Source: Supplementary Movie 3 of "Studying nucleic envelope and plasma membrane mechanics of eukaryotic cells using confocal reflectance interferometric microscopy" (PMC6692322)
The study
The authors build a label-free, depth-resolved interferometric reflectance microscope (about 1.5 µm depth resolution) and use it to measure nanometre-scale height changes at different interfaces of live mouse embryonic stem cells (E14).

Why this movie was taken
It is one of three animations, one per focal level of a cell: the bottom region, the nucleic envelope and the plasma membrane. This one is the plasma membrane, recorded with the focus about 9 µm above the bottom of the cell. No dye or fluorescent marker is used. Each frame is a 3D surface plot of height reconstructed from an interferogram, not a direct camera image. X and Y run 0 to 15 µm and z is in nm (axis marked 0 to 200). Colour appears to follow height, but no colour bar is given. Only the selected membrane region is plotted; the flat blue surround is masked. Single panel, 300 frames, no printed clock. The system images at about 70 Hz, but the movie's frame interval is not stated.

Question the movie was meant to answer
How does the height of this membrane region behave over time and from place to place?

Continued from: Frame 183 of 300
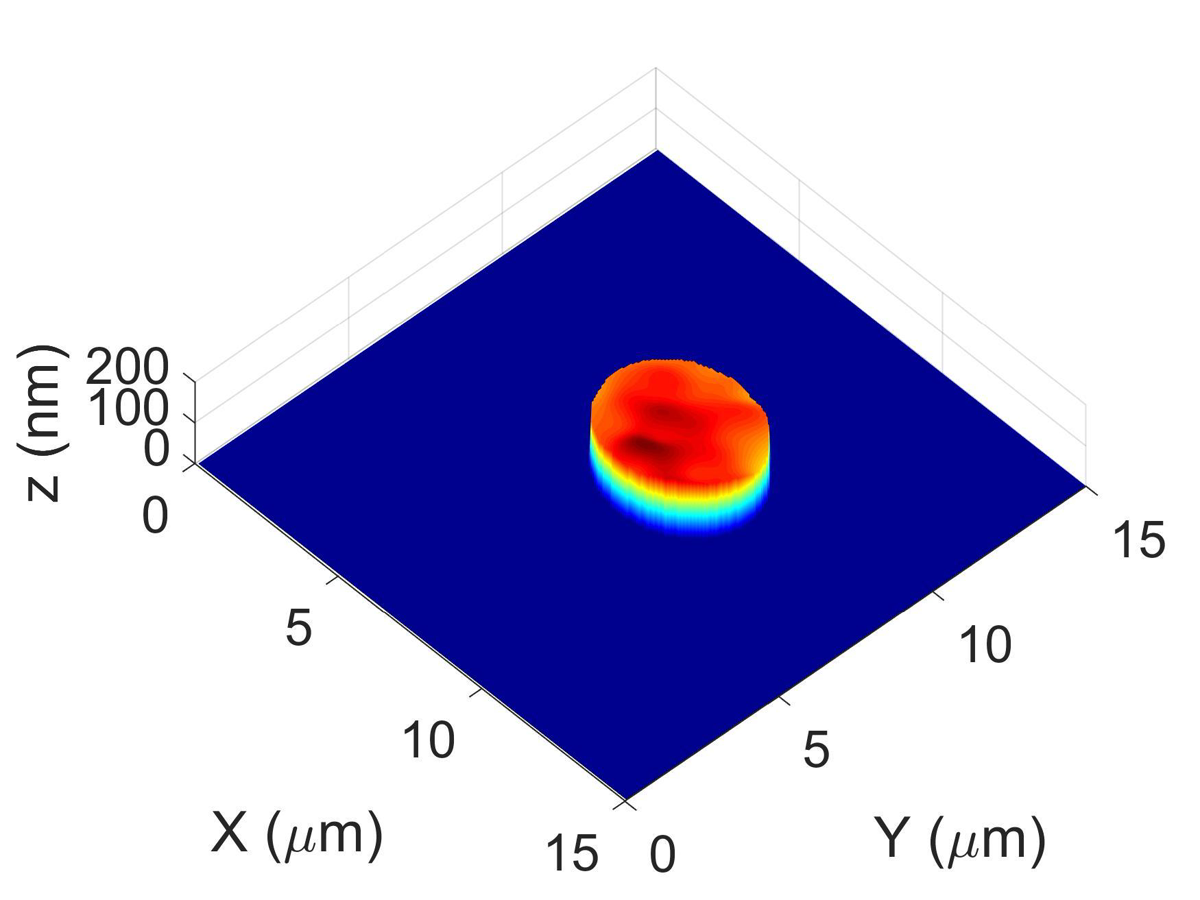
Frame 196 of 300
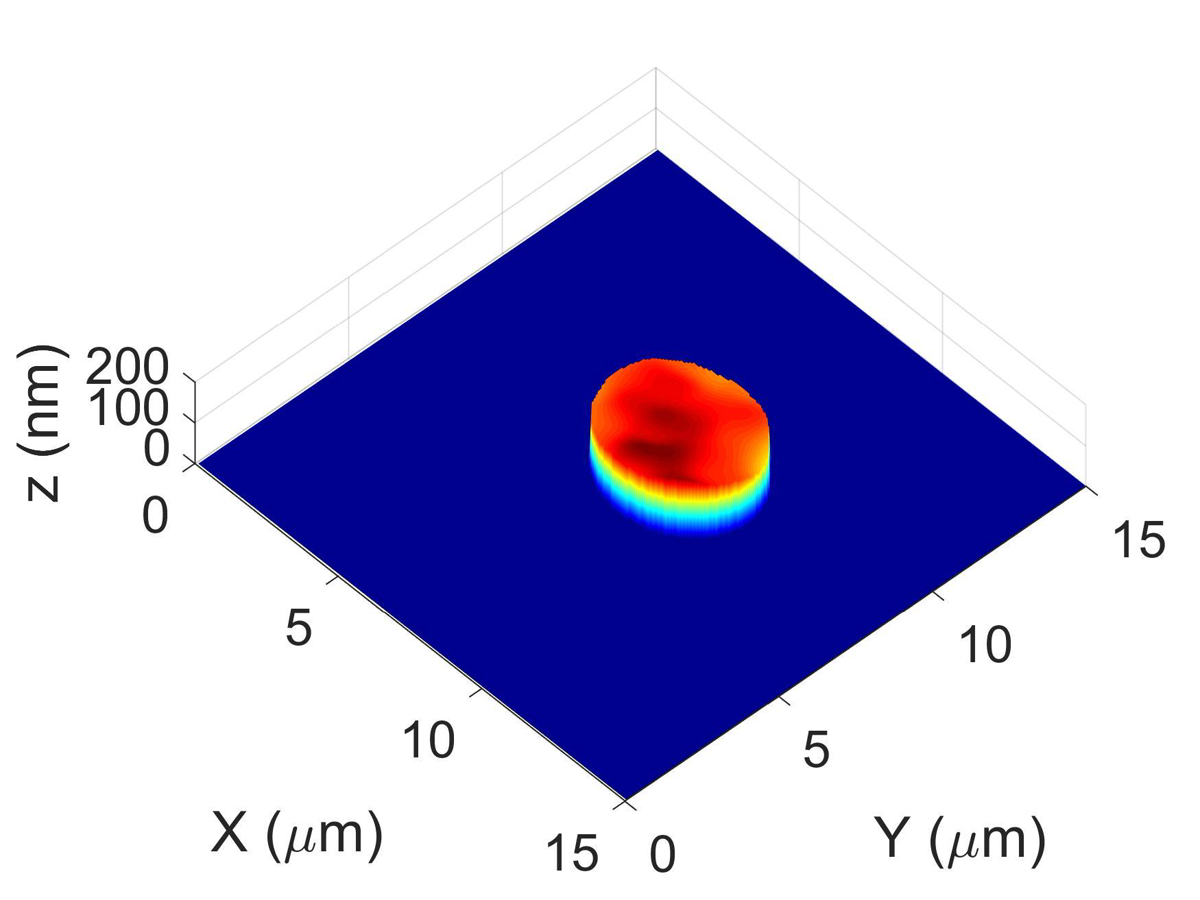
The membrane settles part of the way from its swelling; it does not swell again here. Average height falls about 2 nm and levels off near frame 195. The ground around the low flank and on the far side of the centre goes down most, by roughly 3–5 nm. The centre sinks until about frame 190 and recovers slightly, ending about 2 nm lower. The marginal rise falls by about 5 nm, while the near edge beside it gains about 2 nm. The marginal rise therefore spreads into a lower, longer ridge.

The near edge rises while the marginal crest falls, which indicates local bending on top of the broad descent, although the differences are only a few times the measurement scatter. At 70 Hz the descent takes about 0.2 s. A restoring pull from tension and cortical tethers against cortical and fluid drag would act this way, and so would a slow whole-cell or focus drift. The retained height shows that the membrane does not return to a fixed level after each excursion.

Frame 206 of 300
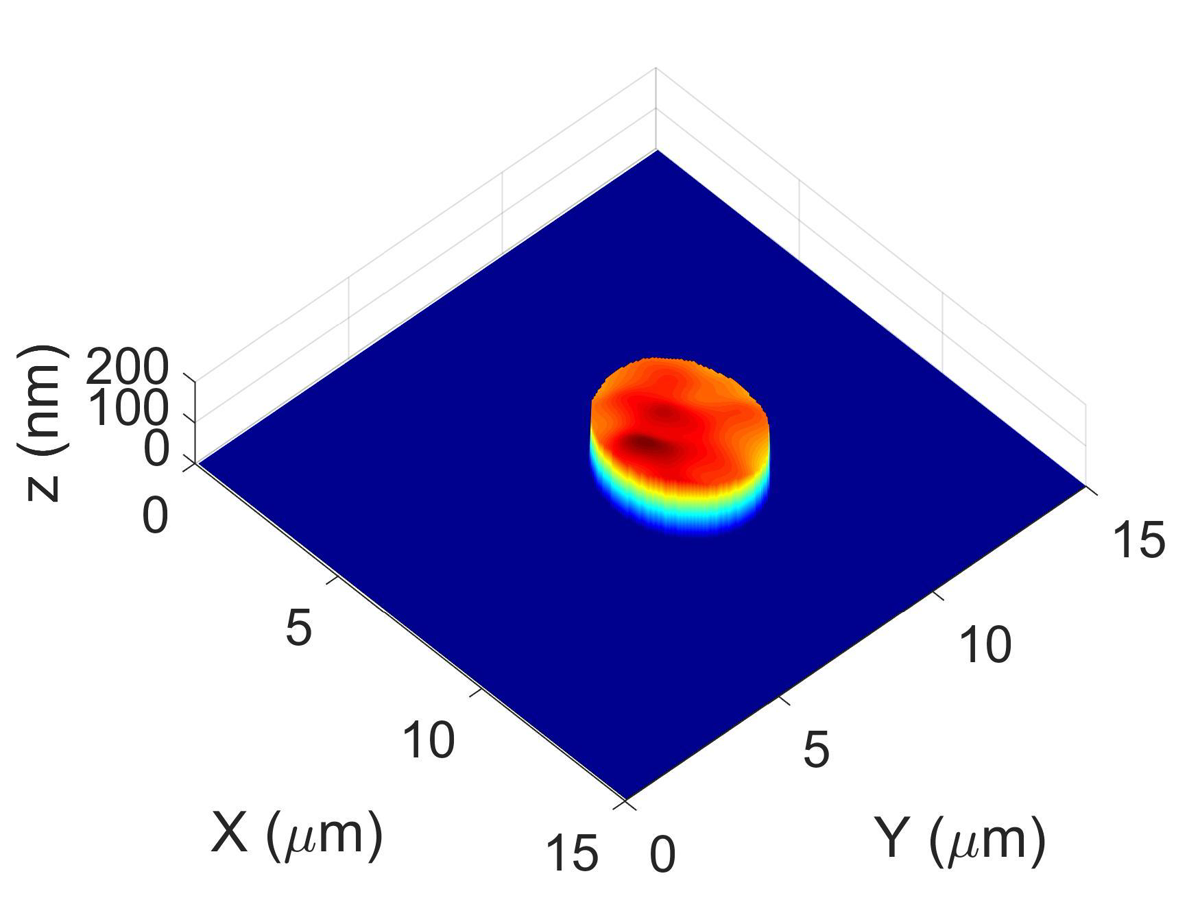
The membrane swells again, to its highest average level so far. The patch climbs almost 4 nm steadily over about nine frames. The centre gains about 5 nm, and the low flank and the ground beside it gain 5–6 nm. The near edge hardly changes. The marginal rise climbs about 5 nm during this lift and then roughly 5 nm more at the very last step, when the average does not move.

The rise is shared by high and low ground, so part of it may be a common movement of the cell surface, the pressure beneath it or the focus. The final jump of the marginal crest is separate and local. At 70 Hz the broad climb takes about 0.13 s, while the crest jump takes a single frame and is a few times the usual scatter. The two rises ride up together without changing place, which again favours fluctuation around a lasting cortical or curvature template.

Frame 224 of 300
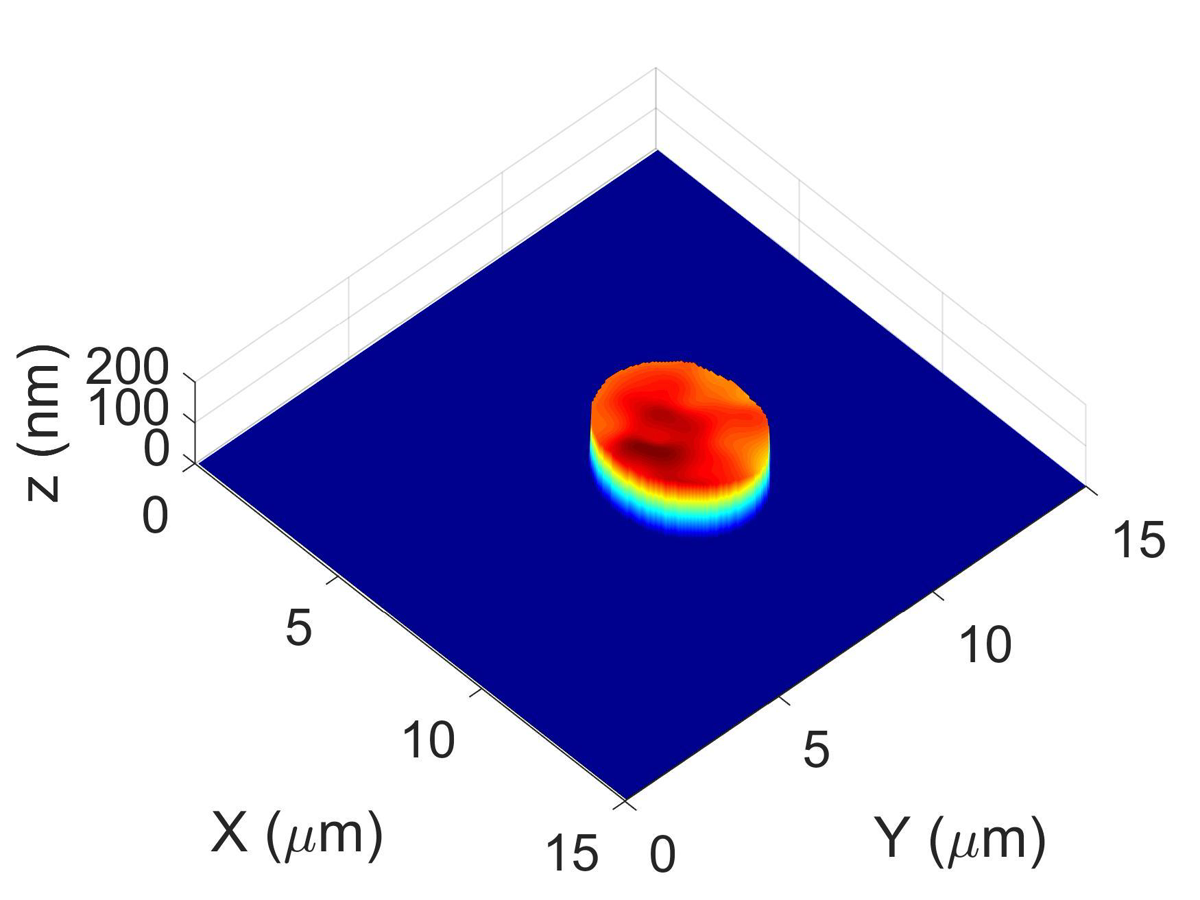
The membrane sinks across the whole patch. Average height holds near its crest until about frame 213 and then falls steadily, ending more than 6 nm lower. The centre loses almost 8 nm, the low flank about 7 nm and the far margin about 8 nm. The marginal rise loses about 11 nm, partly because its last single-frame jump is undone. The near edge first rises a few nanometres and then falls back, so the marginal rise becomes lower and longer. Since the highest point has dropped most, the rescaled shading makes the other regions look raised, but they are lower.

High and low places fall together, so a common movement of cell surface, internal pressure or focus is a strong possibility. The unequal losses show some local bending as well. At 70 Hz the fall takes about 0.15 s after a short plateau. A slow decline with no abrupt step suits strong damping by the cortex, whether thermal or active forces set it off.

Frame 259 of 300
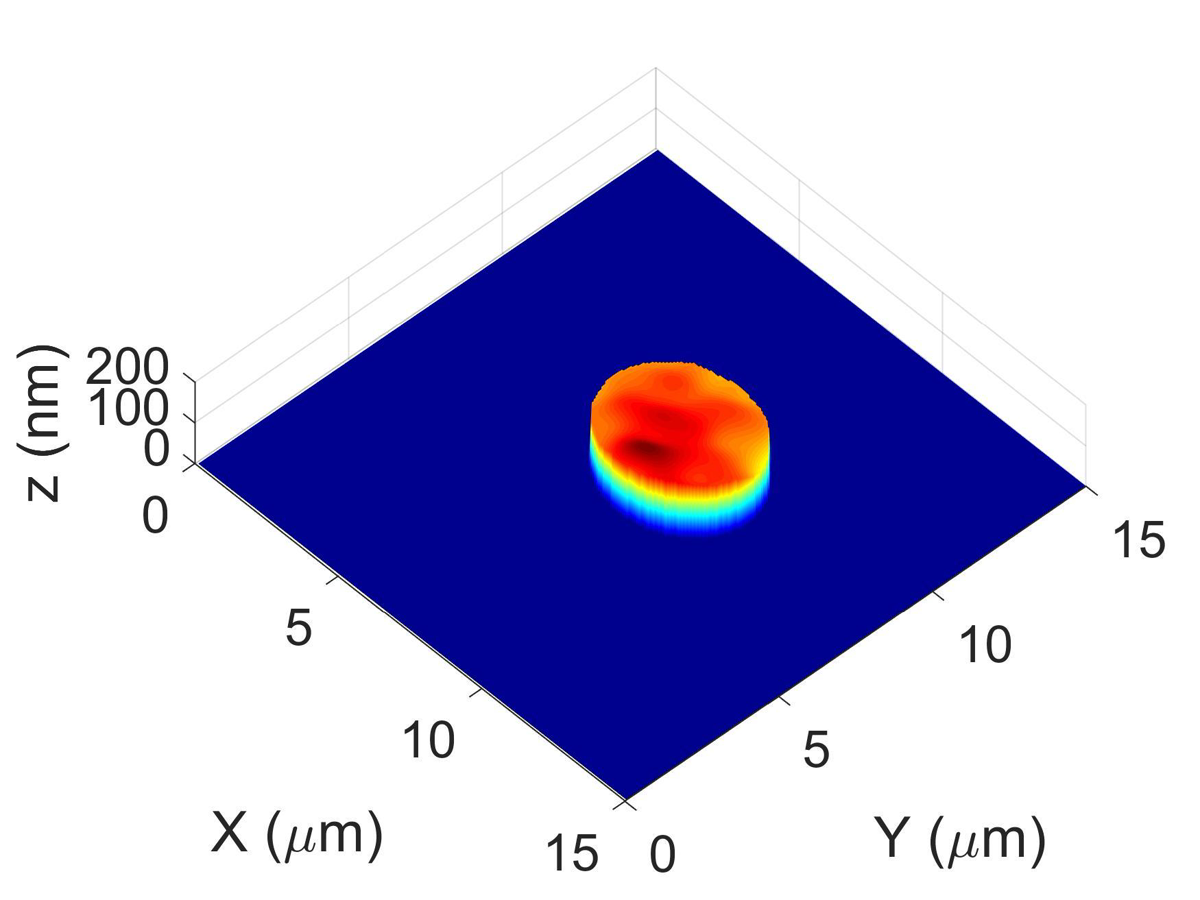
The membrane sinks to its deepest level yet and then recovers. Average height falls a further 6 nm to about 128 nm near frame 242, some 12 nm below the crest at frame 205, and climbs back to 134 nm. All regions share the trough. The marginal rise falls furthest, so near frame 240 the centre almost equals it. During the recovery the marginal rise regains about 11 nm and the centre about 4 nm, which restores the usual order. From about frame 251 a small bump stands 1–3 nm above the saddle that separates it from the centre, near the far margin.

The excursion takes about half a second at 70 Hz and is slow and patch-wide. That suggests membrane and cortex moving together, a pressure change, or cell or focus drift, more than free bilayer ripples. On that clock it falls in the band below 3 Hz where membrane vibrations in T cells depend on ATP (PMC8222795), so active actomyosin force is a fair candidate here, though untested. The bump lasts many frames, so single-frame noise is unlikely to explain it.

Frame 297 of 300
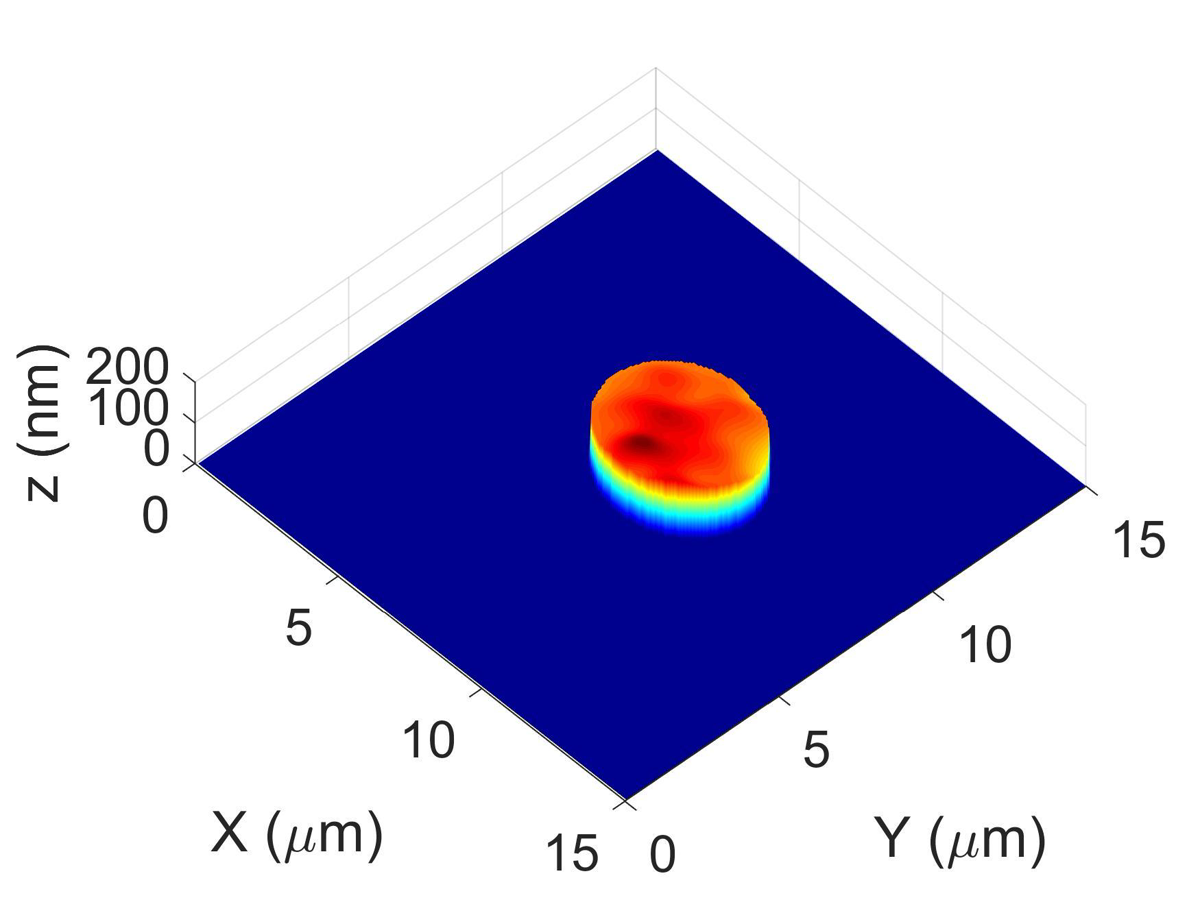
The membrane levels off after its recovery and keeps the same two-rise relief. Average height stays near 135–137 nm, with a shallow crest at about frame 287 and a fall of about 2 nm afterwards. The marginal rise grows by about 7 nm and stands tall from about frame 282 to 294, then comes down again. The centre strengthens by about 5 nm to frame 278 and loses half of that. Near frame 291 the far margin is not unusually low; the tall marginal crest only makes it look so. The near edge and front edge sink gradually, by 7–8 nm from their levels soon after frame 260. The ground between the rises and the low flank peaks near frame 291.

Opposite trends at neighbouring places require local bending. The tall marginal crest lasts about 0.2 s at 70 Hz, so it is a real local excursion and not single-frame noise; a slow mode or a local cortical push could produce it. The far-margin bump weakens and returns in about the same place, which suggests a weak standing feature. On that clock the main relief has now lasted more than four seconds.

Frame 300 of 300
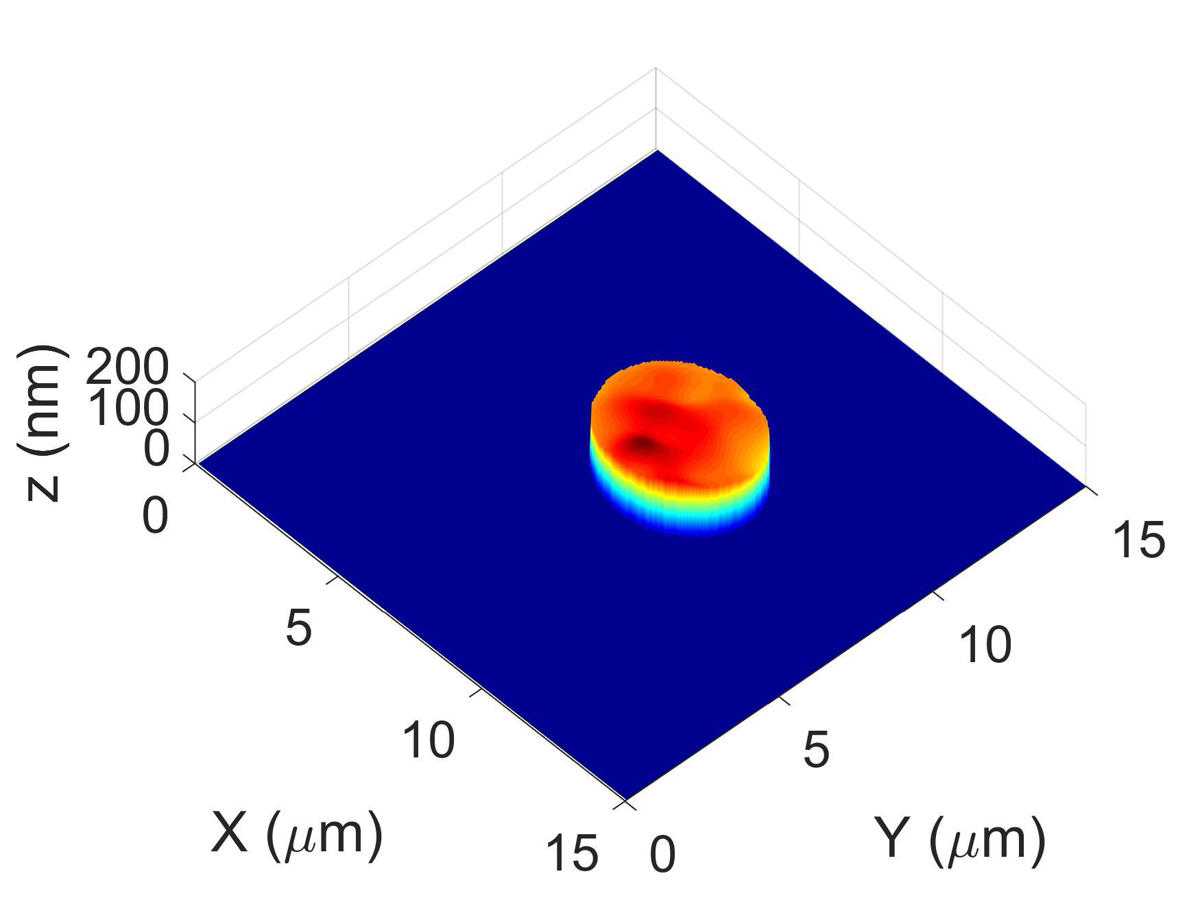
The membrane as a whole does not change: its average height stays within about 0.4 nm, so there is no final lift or sinking. The marginal crest dips about 3 nm for a frame or two and regains 5 nm, the centre moves by about 2 nm, and the dip on the far side deepens by about 3 nm. The far-margin bump is fainter. A faint hollow lies between the two rises.

These local shifts take about 40 ms at 70 Hz and are only two to three times the frame-to-frame scatter, so they may be quick bending or phase noise. The movie's answer has three layers. A two-rise relief lasts throughout; the whole patch swells and sinks slowly around it by several nanometres; and local differences of a few nanometres come and go at individual places. Whether cortex or cell curvature holds the relief, and whether thermal or active force moves it, would need perturbation, for example of actin, myosin or ATP.

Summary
The upper surface of this mouse embryonic stem cell is a lipid bilayer tethered to a thin actin cortex. In such cells membrane tension depends on bilayer tension and on attachment to the cortex, with ezrin-family linkers prominent (PMC7875115). Here nothing was labelled or perturbed, so forces are inferred.

Times assume playback at 70 Hz, about 4.3 s in all. The shading is rescaled to the highest point of every frame, so heights are read from the fixed z axis. Across a patch roughly 4 µm wide, a marginal rise (about 156 nm), a central rise (about 147 nm) and a low flank (about 115 nm) last throughout. Around this relief the whole patch swells and sinks: up near frame 20 (0.3 s), down near 63 (0.9 s), slightly up near 80, down near 124 (1.8 s), up near 157, 180 and 204 (2.2, 2.6, 2.9 s) with partial settling between, deepest near 242 (3.5 s), then back to a plateau with a crest near 287 (4.1 s).

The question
Over time, average height ranges over about 12 nm (128–140 nm) with no fixed rhythm, each swing taking about 0.1–0.6 s and seldom moving abruptly. It keeps no net drift: frames 1 and 300 differ by little over 1 nm. From place to place, about 60% of the height variance is shared by the whole patch. The rest is local: the front edge varies most (about 4 nm standard deviation), the low flank and the margin away from it somewhat less (about 3 nm), and the centre only slightly more than the patch average. Frames 206 and 242 show the extremes; 108–146 show edge dips forming and filling; 282–294 show a tall marginal crest over a nearly level patch. Abrupt looks of lifting, as at frame 67, come from the highest point falling. Frame interval, noise floor and driving force remain undetermined.

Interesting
The slow swings are the main finding. Almost all their power lies below 3 Hz at 70 Hz, the band where membrane vibrations of T cells depend on ATP (PMC8222795). Active actomyosin force, slow thermal motion damped by the cortex, pressure change, or cell, focus or phase drift could each cause them. The nuclear-envelope movie has patch-wide swings of about 8 nm, while the bottom of the cell relative to its surroundings is steady to about 1 nm; that limits noise at the bottom but does not exclude drift at the other focal levels. A fixed reflector imaged together with the membrane, fixed cells, ATP depletion and blebbistatin would separate these.

The two rises return after every excursion. Cortical structure or cell curvature could hold them, but a fixed optical phase background could mimic them. Cortical actin typically turns over in tens of seconds (PMC6080608), so four seconds cannot distinguish these. Longer records, refocusing, and actin imaging before and after latrunculin would.

A small bump near the far margin stands 1–3 nm above its saddle for stretches around frames 20–35, 251–263 and 270–285, always in about the same place. It may be a cortical fold or a slow bending mode. Confidence is low; time-averaged maps with membrane and actin labels would test it.

